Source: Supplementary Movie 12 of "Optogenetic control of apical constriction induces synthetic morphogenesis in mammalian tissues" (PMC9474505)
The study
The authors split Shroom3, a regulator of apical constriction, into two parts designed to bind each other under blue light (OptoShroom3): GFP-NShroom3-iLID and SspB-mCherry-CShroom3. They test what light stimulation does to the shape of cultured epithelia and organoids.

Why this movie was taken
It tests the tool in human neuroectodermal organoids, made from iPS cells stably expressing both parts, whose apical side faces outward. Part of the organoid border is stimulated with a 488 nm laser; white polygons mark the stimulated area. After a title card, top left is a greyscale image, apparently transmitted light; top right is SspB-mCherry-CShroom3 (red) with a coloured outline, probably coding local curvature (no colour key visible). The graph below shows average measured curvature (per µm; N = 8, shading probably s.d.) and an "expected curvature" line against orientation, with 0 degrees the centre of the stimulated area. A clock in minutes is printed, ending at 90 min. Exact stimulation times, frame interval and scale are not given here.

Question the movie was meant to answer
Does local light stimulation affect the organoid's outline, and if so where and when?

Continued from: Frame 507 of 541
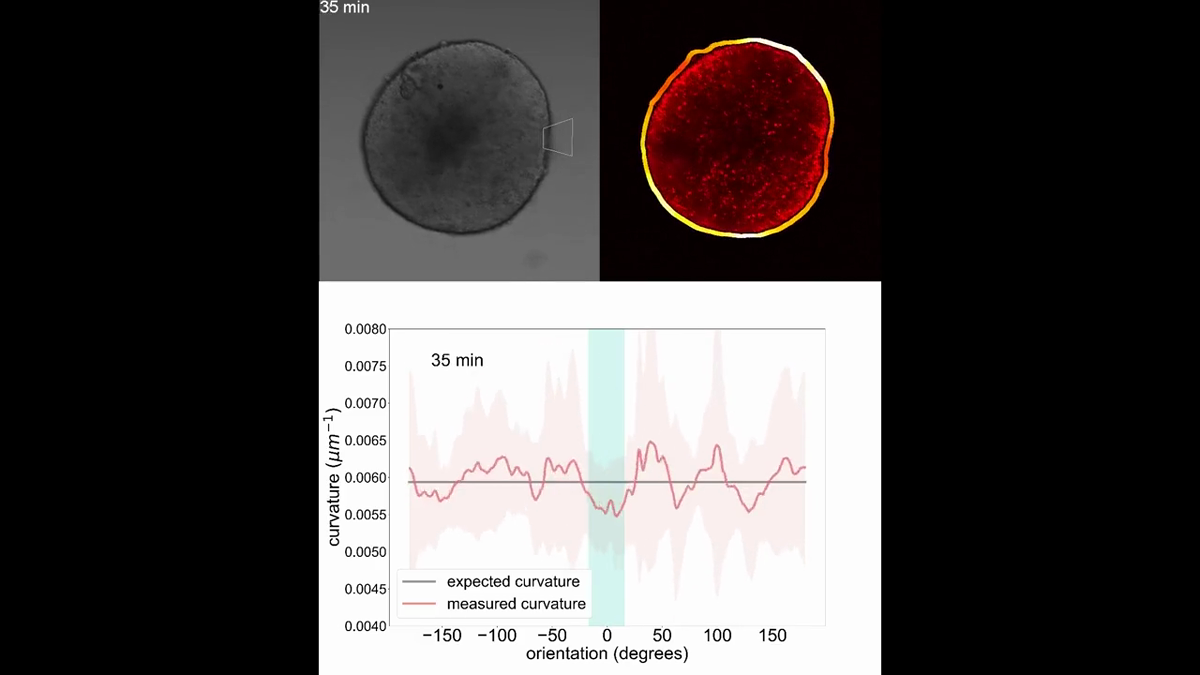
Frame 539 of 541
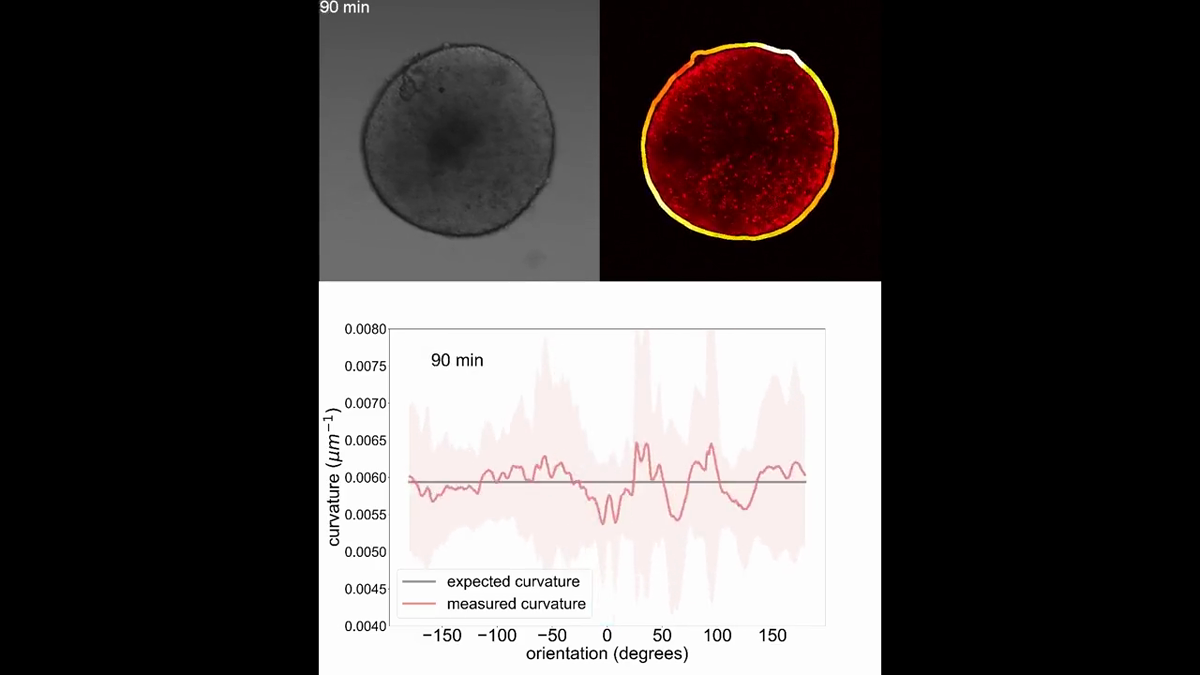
The lit epithelium flattens almost to a plateau, then springs partly back once the light stops, as expected for reversible, actively maintained apical tension. Mean curvature across the lit sector eases from about 0.0055 per µm at 40 min to 0.0052 at 55 min and 0.0051 at 70 to 75 min, probably because apical actomyosin tension comes to balance tissue resistance.

It then rises steadily, to 0.0053 at 80 min, 0.0054 at 85 min and 0.0056 at 90 min. That restores about 45% of the lost curvature, and the rise has not levelled off, so the recording ends before showing whether recovery would be complete. The remaining trough is narrower and no deeper than the unlit dip near 65 degrees. Curvature in the flanking tissue also begins to fall back, as it should if the bend is returning to the lit patch.

In the example organoid, a lit arc that was flat at 75 min bulges almost as much at 90 min as before light, so remodelling there is largely elastic rather than permanent. CShroom3 beneath that border drops close to its dark level between 75 and 80 min, while the bulge takes about 15 min to return. This fits iLID release within minutes, followed by slower loss of myosin tension or viscous relaxation of the tissue.

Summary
In these neuroectodermal organoids the apical surface faces outward, so tension there sets the outline. Blue light should bind CShroom3 to NShroom3 at apical junctions, where Rho kinase and myosin II could shorten the outer face against the basal side. Neither myosin nor cell shape was imaged.

Two organoids, shown three times over 0 to 95 min and lit from about 20 to 75 min, straightened along the lit stretch and partly bulged again afterwards, but also remodelled elsewhere. One probably tilted in a jump at 75 to 80 min, so they are weaker evidence. Averaged over eight organoids aligned to the light, curvature across the lit sector was 0.0062 per µm through 15 min, 0.0059 at 20 min, 0.0055 at 40 min and 0.0051 to 0.0052 from 55 to 75 min. After the light it rose to 0.0053 at 80 min and 0.0056 at 90 min, still climbing. The example organoid's lit border flattened by 25 to 30 min, dented slightly and bulged again almost fully by 90 min, suggesting largely elastic deformation.

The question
Yes, mostly clearly: local light lowers outline curvature on average, centred on the lit sector (about ±16 degrees). The response is visible by 20 min, within about 5 min of light onset, is half complete by 30 min, nearly levels off from 55 to 75 min and is about 45% reversed by 90 min. The averaged series shows this: baseline at frame 367, the first fall at frame 437, deeper flattening around frame 507 and recovery at frame 539. Frames 251 to 365 support it more weakly.

The mechanism is answered only partly. In the example organoid, CShroom3 beneath the lit border rose by about a fifth with the light and fell again by 80 min, with no matching rise and fall elsewhere. This supports recruitment, but it is one organoid and the drawn outline hides the apex. The spread is wide, and no illuminated organoid lacking OptoShroom3 is shown, so a direct effect of light is not excluded.

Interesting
1. *Shape slower than recruitment.* CShroom3 at the lit border nears its plateau within 10 min and largely leaves within about 5 min of darkness, whereas average shape takes about 40 min to flatten and is still recovering after 15 min. In HeLa cells iLID binds and releases with half-times of about 5 and 20 s (PMC10393062). Myosin build-up and decay or tissue viscosity probably limits the shape change. Confidence is moderate, because recruitment is seen in one organoid every 5 min. Image recruitment, phosphorylated myosin and shape together, and cut the apical surface by laser to measure tension.

2. *Where the lost curvature goes.* A closed outline must turn through 360 degrees. Losing about 0.001 per µm over roughly 95 µm removes about 5 degrees. Tissue between about 20 and 100 degrees on both sides gains about 0.00025 per µm in step with the loss and begins to give it back afterwards, while the far side flattens slightly. The bend therefore seems to spread widely instead of forming a sharp shoulder. Confidence is low to moderate, because the gain is small beside the spread. Vary patch size and track cells in three dimensions.

3. *CShroom3 puncta.* They are scattered inside the organoid before light, so are not light-induced. They could be aggregates, or mCherry persisting in lysosomes, reducing the available pool. Their presence is clear, but their identity is a guess. Co-stain lysosomes and measure puncta turnover by photobleaching recovery.

